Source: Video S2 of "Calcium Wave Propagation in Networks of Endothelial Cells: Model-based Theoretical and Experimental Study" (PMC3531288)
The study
The authors grow human umbilical vein endothelial cells (HUVEC, ATCC CRL-1730) on plasma-patterned polystyrene dishes in lines about one cell wide (20–30 µm channels) or in branched shapes, poke chosen cells mechanically, follow calcium, and compare with a reaction-diffusion model.

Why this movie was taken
It shows a single chain in which two cells, with six cells between them, are poked at the same time. The two probes (30-gauge syringe needles on micromanipulators) are at top left and bottom right. Cells are loaded with the calcium dye Fluo-3 AM (green, brighter when cytosolic calcium rises) and kept at 37 °C in HBSS without calcium or magnesium. The first frame is phase contrast, showing cell outlines; the last is fluorescence. The probes are also visible in green. Fluorescence images were recorded every 1.2 s; no clock or scale bar is printed. Cell spacing in single chains averages about 31 µm.

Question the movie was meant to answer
When two cells of one chain are stimulated together, which cells change in calcium, when, and what happens in the stretch between them?

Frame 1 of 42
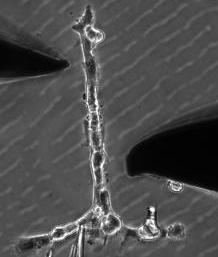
The endothelial cells have lined up end to end along the adhesive stripe, forming a chain about one cell wide that joins a transverse row at its lower end. Each cell in the chain therefore touches essentially one neighbour on either side, so a signal passed by contact can only travel up or down the line. In human umbilical vein cells on stretched gels, calcium entry through stretch-activated channels triggers phospholipase C, and the resulting IP3 spreads the rise by opening stores in the endoplasmic reticulum (PMC3203865). IP3 and calcium can cross gap junctions, while released ATP can diffuse outside and act on purinergic receptors. With no calcium added to the bath, entry should be small and any rise here should come mainly from stores, which need time to refill. Poking two cells with six between them asks whether signals arriving from both sides meet, add up or fade in the middle.

The chain looks intact and unstimulated: most cells are flat and elongated along the stripe with continuous outlines, and both needle tips stand off beside it, one near the upper cells, one near the lower. At the junction, a large round cell is joined by a thin process to the next cell along the row, so the row is not isolated from the chain. A few rounded, phase-bright cells, near the top and at the junction, are probably loosely attached or unhealthy and may respond differently. Phase contrast cannot show calcium, so the resting level is still unknown.

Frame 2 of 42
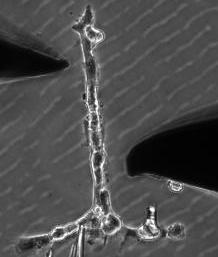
The endothelial chain stays at rest over this interval. Its cells keep the same outlines and contacts, and neither needle has moved closer to touch one, so stimulation has not begun. This stillness makes a useful mechanical baseline: the cells hold their spread, elongated shape along the stripe without visible retraction, so their attachments were stable before the poke.

The one local difference is at the junction with the transverse row, where a cluster of small phase-bright bodies now shows a clearer round, ring-like profile. It could be a membrane bleb on a stressed cell, which would fit the earlier suspicion that some cells here are unhealthy, but a loose vesicle or debris shifting in the bath would look the same. The change is too small and isolated to count as a response of the chain. This is still phase contrast, so a calcium change could not be seen even if one were happening.

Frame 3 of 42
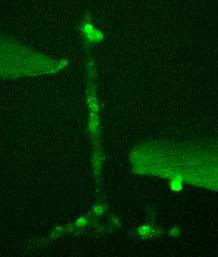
The endothelial chain is still unstimulated, and the switch to Fluo-3 fluorescence gives the first view of its resting calcium signal. Both needles remain clear of the line, so the brightness differences between cells are a baseline, not a wave. Most spread cells glow faintly, as expected when pumps keep cytosolic calcium low; two adjoining cells in the upper middle are somewhat brighter. Fluo-3 is not ratiometric, so uneven dye loading or cell thickness could explain this as well as higher calcium.

The strongest signals come from the rounded cells near the top and in the transverse row, and from a rounded body stuck to the lower needle, probably a detached cell. Rounding stacks more dye in the light path, but stressed cells may also hold raised calcium. The large round cell at the junction stays dim, perhaps because it loaded poorly or leaked dye. The small ring-like body beside it coincides with a dye-bright spot, which favours cellular material over inert debris.

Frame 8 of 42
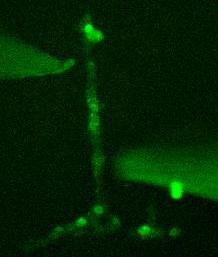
The endothelial chain is still holding its resting calcium. Over roughly six seconds, if each frame is one 1.2 s exposure, no cell brightens beyond the flicker between neighbouring frames, and no wave appears. Both needles begin closing in late in this interval, but neither visibly reaches the line. So far, fluid stirred by the approach has not triggered a detectable rise, although endothelium can respond to flow and a delayed response remains possible.

The two brighter cells in the upper middle and the rounded cells keep their relative signals. That argues against brief calcium spikes in progress and favours uneven dye loading, thickness or a steady calcium difference. With no spontaneous activity visible, a later rise could be timed against a quiet baseline.

The bright body beside the lower needle may not be a detached cell stuck to it, as I suggested: it lengthens and shifts with the needle's edge but does not follow the tip toward the chain, so a loosely dragged cell or a reflection is also possible.

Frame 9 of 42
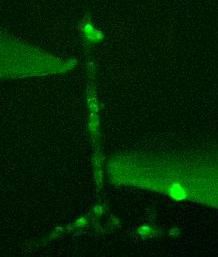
A first, local calcium rise probably begins now in the cell facing the lower needle, which has closed most of its gap and sits almost against the edge of the chain. Fluo-3 jumps in one frame at the lower end of this target zone, on the side nearest the needle, by far more than the flicker seen at rest. The rise stops short of the main body of the cell just above, and the stretch nearer the junction stays at rest.

Light scattered from the needle could add to it, but cells equally close to the needle's glow do not brighten and the gap between needle and cell stays darker, so a real rise fits better. Contact or near-contact may have opened stretch-sensitive channels or started a small store release; no dent or displacement is visible.

The upper needle has moved in only slightly and remains separate from its target, which holds its resting level. The two brighter upper-middle cells are also steady, so no signal is yet travelling through the stretch between the targets.

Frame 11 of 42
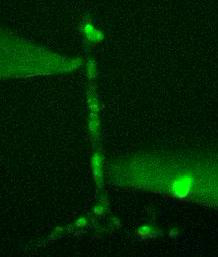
Both target zones now raise their cytosolic calcium strongly and in the same frame. One frame earlier the upper target and the main cell body beside the lower needle were still at rest; now Fluo-3 roughly doubles in both, so these two rises begin within about 1.2 s of each other. The lower zone had a head start, since the small patch nearest its needle has been raised for about 2.4 s. That patch keeps its level although the needle's glow beside it is fading as the needle pulls away, which confirms a calcium rise and not scattered light. The lower zone may hold two cells, the touched one and its upper neighbour, or one cell recruited in two steps.

Such a fast, local onset fits membrane deformation leading to IP3 and store release, with little calcium in the bath to enter. Actual indentation is not resolved, and brief membrane damage could contribute.

Just above the junction, a separate elongated cell also brightens in this frame, so the signal is already reaching beyond the lower target on its far side. The two brighter upper-middle cells hold their level, so neither signal has reached the middle.

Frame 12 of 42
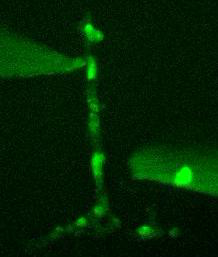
Both target cells keep raising their cytosolic calcium, and the lower one does so after its needle has pulled back. Its Fluo-3 signal has grown, most clearly at the upper end, so the response outlasts the contact and cannot be light scattered from a needle beside it. That fits store release that continues once triggered, probably because IP3 persists and calcium promotes further opening of its receptors. The upper cell, with its needle still at its edge, has brightened strongly along its length and is catching up, so the two cells differ more in speed than in whether they respond.

The stretch below the lower target, just above the junction, is brighter again. This second step strengthens the case for a neighbour responding, by gap junctions or released ATP, although the cell border is not resolved. The two upper-middle cells show no rise, so calcium has not yet risen in the centre between the targets.

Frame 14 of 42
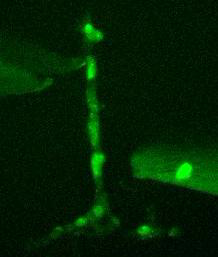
The calcium response has now jumped to the first untouched cell above the lower target, which more than doubles its Fluo-3 signal within one frame, about 2.4 s after the targets' main rise. The stretch below the upper target only begins to brighten in the second step. Signals therefore seem to enter from both ends, the lower one ahead, consistent with that zone's earlier start. The middle is still quiet: the two upper-middle cells themselves have not clearly risen, although the new signal comes right up to the edge of the lower one.

The responding cell was not touched, so IP3 passing through gap junctions or ATP released into the bath probably triggers its own stores; this movie cannot separate the routes. The abrupt step, followed by little further growth, looks more like store release set off at a threshold than like a messenger seeping in. Its rise is weaker than in the targets.

On the other side of the lower target, the cell above the junction holds its rise and the small body at the junction brightens too, so the signal also spreads outward. Both targets stay bright, the upper one as its needle starts to withdraw.

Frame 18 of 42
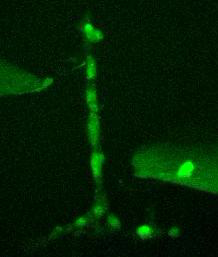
The calcium signal now recruits a cell below the upper target and, late, the cells of the transverse row. The untouched cell nearest the upper target about doubles its Fluo-3 over the first two steps, then levels off, while the cell that fired first above the lower target passes its peak and starts to dim. Between these two, the upper-middle cells still show no clear rise of their own, so the signals have not yet joined. Both targets fade gradually after the needles have withdrawn, so cytosolic calcium is being cleared far more slowly than it rose.

About 6 s after the targets' main rise, a rounded cell farther along the row brightens; one frame later the large, previously dim round cell at the junction and the cell at the row's end follow. The round cell was therefore loaded and still able to release calcium. Phase contrast showed a thin process joining it to the farther cell, so contact is possible, but the farther cell rising first does not fit a simple cell-to-cell relay outward. Released ATP, perhaps carried by fluid the needles stirred, is a plausible alternative.

A fine thread beside the upper target appeared with needle contact and outlasts withdrawal; it is probably a pulled membrane tether or smeared cell material.

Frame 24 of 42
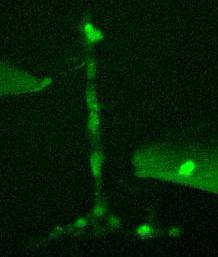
The calcium response reaches its last cells while the earlier ones are already clearing. About 10 s after the targets' main rise, the lower of the two upper-middle cells steps up, peaking one frame later; it is the last cell to respond in the stretch between the targets, and its neighbours on both sides had fired earlier. In the same few frames the rounded cell at the top of the chain, above the upper target, also brightens. The upper of the two upper-middle cells still shows no clear rise. These late cells may have been reached by relayed IP3 or by slowly spreading ATP; a long delay at the centre gives no sign that two arriving signals sped the response.

Elsewhere recovery is much slower than the rise, as expected when store release stops and pumps take over. SERCA probably returns some calcium to the endoplasmic reticulum while the plasma membrane pump exports the rest, and the calcium-free bath offers little to replace it. The first untouched cell above the lower target is back near its resting signal by the end. The upper target has lost most of its rise and the main body of the lower target about half, while the lower part of that zone fades more slowly. The late responders in the row also dim, so their rises were transient too. No cell has fired a second time.

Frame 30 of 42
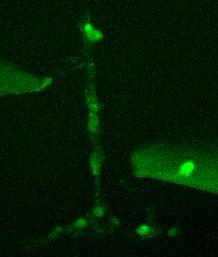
The chain keeps clearing calcium and is settling toward its resting pattern, with no second wave or oscillation over about 7 s. The upper target completes its recovery, about 20 s after it was poked: its Fluo-3 signal falls to the same fraction of its resting value as in cells that never clearly responded. The lower target zone fades more gradually and remains visibly brighter than the upper one, most of all in its lower part. The difference between targets could reflect a longer-lasting IP3 signal or slower pumping in the lower zone; it need not mean dye loss from the upper cell, whose signal has not dropped below that of its untouched neighbours.

Between them, the late central cell relaxes and the two upper-middle cells again stand out from their dimmer neighbours, as they did before stimulation. This supports a standing difference in loading, thickness or resting calcium, rather than lasting addition of the two waves. The late responders in the row and the rounded cell at the top fall back too. Unresponsive cells are now roughly a fifth to a third dimmer than at the start, so bleaching or slow dye loss accounts for part of every late decline. In endothelium generally, external calcium sustains a plateau after store release; its absence from the bath fits this decline.

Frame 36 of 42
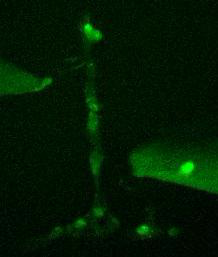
The lower target zone is now finishing its calcium recovery, well after the upper one. Its main body is close to rest, while its lower part, nearest where the needle touched, is still clearly above its resting level but sinking over about 7 s. The upper target, already recovered, changes little. Decline along the chain has slowed, as expected when pumps such as SERCA and the plasma membrane pump have less cytosolic calcium left to clear.

The lower zone started no brighter than other chain cells at rest and is returning toward that level, so its lingering signal was a longer calcium transient, probably from more sustained IP3, slower clearance or a small lasting membrane injury, rather than heavier dye loading. The upper target fades in step with untouched cells, which argues against any marked loss of dye through a ruptured membrane.

The two upper-middle cells and the rounded cells fade only slightly, in line with gradual bleaching or dye loss. No cell rises again, so the paired stimulus has produced no visible renewed wave or oscillation; whether stores have refilled cannot be judged.

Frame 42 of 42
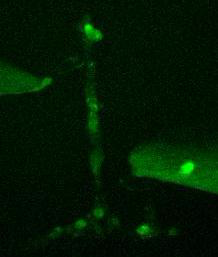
The endothelial chain has nearly settled, about 37 s after the targets' main rise. Only the lower part of the lower target zone still sheds a little excess Fluo-3 signal; its main body fades almost in step with untouched cells, and the two upper-middle cells remain the brightest of the flat cells. That is the order seen before the poke, so the targets' extra brightness was a transient calcium rise, not heavier dye loading. The slow tail fits pumps working against little remaining excess calcium, over a general bleaching or dye loss that has taken roughly a third of the resting signal in most unresponsive cells.

The small body at the junction has crept slightly away from the chain over the second half of the movie while the chain itself stayed put. Junction cells may be retracting, perhaps because cadherin contacts weaken without bath calcium.

No cell brightens again. Taken together, the movie shows strong rises in both target zones in the same frame, abrupt responses in untouched cells inward and outward over the next seconds, a central cell firing last about 10 s on, then uneven recovery over tens of seconds. The signals closed in on the middle from both sides, but neither summation where they met nor passage through one another is demonstrated. A single relaxation without a second wave fits one store-release episode with no calcium supplied by the bath; whether the stores are depleted or the cells refractory would need a second poke.

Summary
The patterned endothelial cells can pass a calcium signal to neighbours by messengers crossing gap junctions or by released ATP. The bath contains no added calcium, so the rises probably came mainly from internal stores, opened by IP3 after membrane deformation. The chain was quiet through frame 8. A small patch facing the lower needle rose first (frame 9). Taking frame 11 as time zero and 1.2 s per frame, both target zones then rose strongly in Fluo-3 in the same frame, along with a cell above the junction. At about 2 s (frame 13) the first untouched cell above the lower target fired, and at 4 to 5 s (frames 14 and 15) the one below the upper target. At 6 to 7 s (frames 16 and 17) three cells in the transverse row rose. At about 10 s (frames 19 and 20) a central cell and the rounded cell at the top rose last. Calcium then fell slowly and unevenly to frame 42, as expected when pumps clear the cytosol, over a background of gradual bleaching or dye loss. The upper target recovered by about frame 30, before the lower, and no second wave followed.

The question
Largely answered for order, not for interaction. The poked zones rise first (frames 9 to 12) while the middle stays at baseline. The stretch between then responds in abrupt steps from both ends, the lower side leading (frames 13 to 15), and the lower of the two upper-middle cells fires last (frame 19), after cells on both sides of it. The upper of these two never clearly rises. By frame 30 the middle has its resting pattern again. What happens where the signals meet stays open: the six intermediate cells cannot all be separated in fluorescence, two were already brighter at rest, and this chain was not also poked at one end. In the companion movie of a different chain poked once, the signal reaches the far end in about 6 s, so one poke can invade a whole chain. The late central response here gives no sign that two signals helped each other, but summation, cancellation and crossing remain undecided.

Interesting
First, in the row the farther rounded cell brightens one frame before the large round cell nearer the chain (frames 16 and 17), although phase contrast shows a thin process joining them. This does not fit a simple outward relay and could mean released ATP; confidence is high that they rose, low on the route. Apyrase or purinergic blockers would test ATP. Carbenoxolone and 18β-glycyrrhetinic acid are poor tests of gap junctions because they also inhibit IP3-evoked release (PMC9328419), and in intact arteries IP3 waves can spread without gap-junction diffusion (PMC12243451).

Second, the lower target zone was touched and released sooner yet stayed raised longer, most of all nearest the needle (frames 9 to 42). The upper target ends no dimmer, relative to its start, than untouched cells, so dye leakage need not explain the difference. IP3 produced, clearance capacity or a small membrane injury could. Measured force, a ratiometric dye and a membrane-damage marker would help.

Third, the signal slows or skips in the middle: about 2 s to the first cell above the lower target, but about 7 s more to the central cell, with one of its neighbours silent (frames 13 to 20). Messenger falling toward a release threshold would explain this, as would cell-to-cell differences; confidence is moderate in the timing, low in the cause. Poking each target alone, then both, in one chain would show whether the central cell needs both.

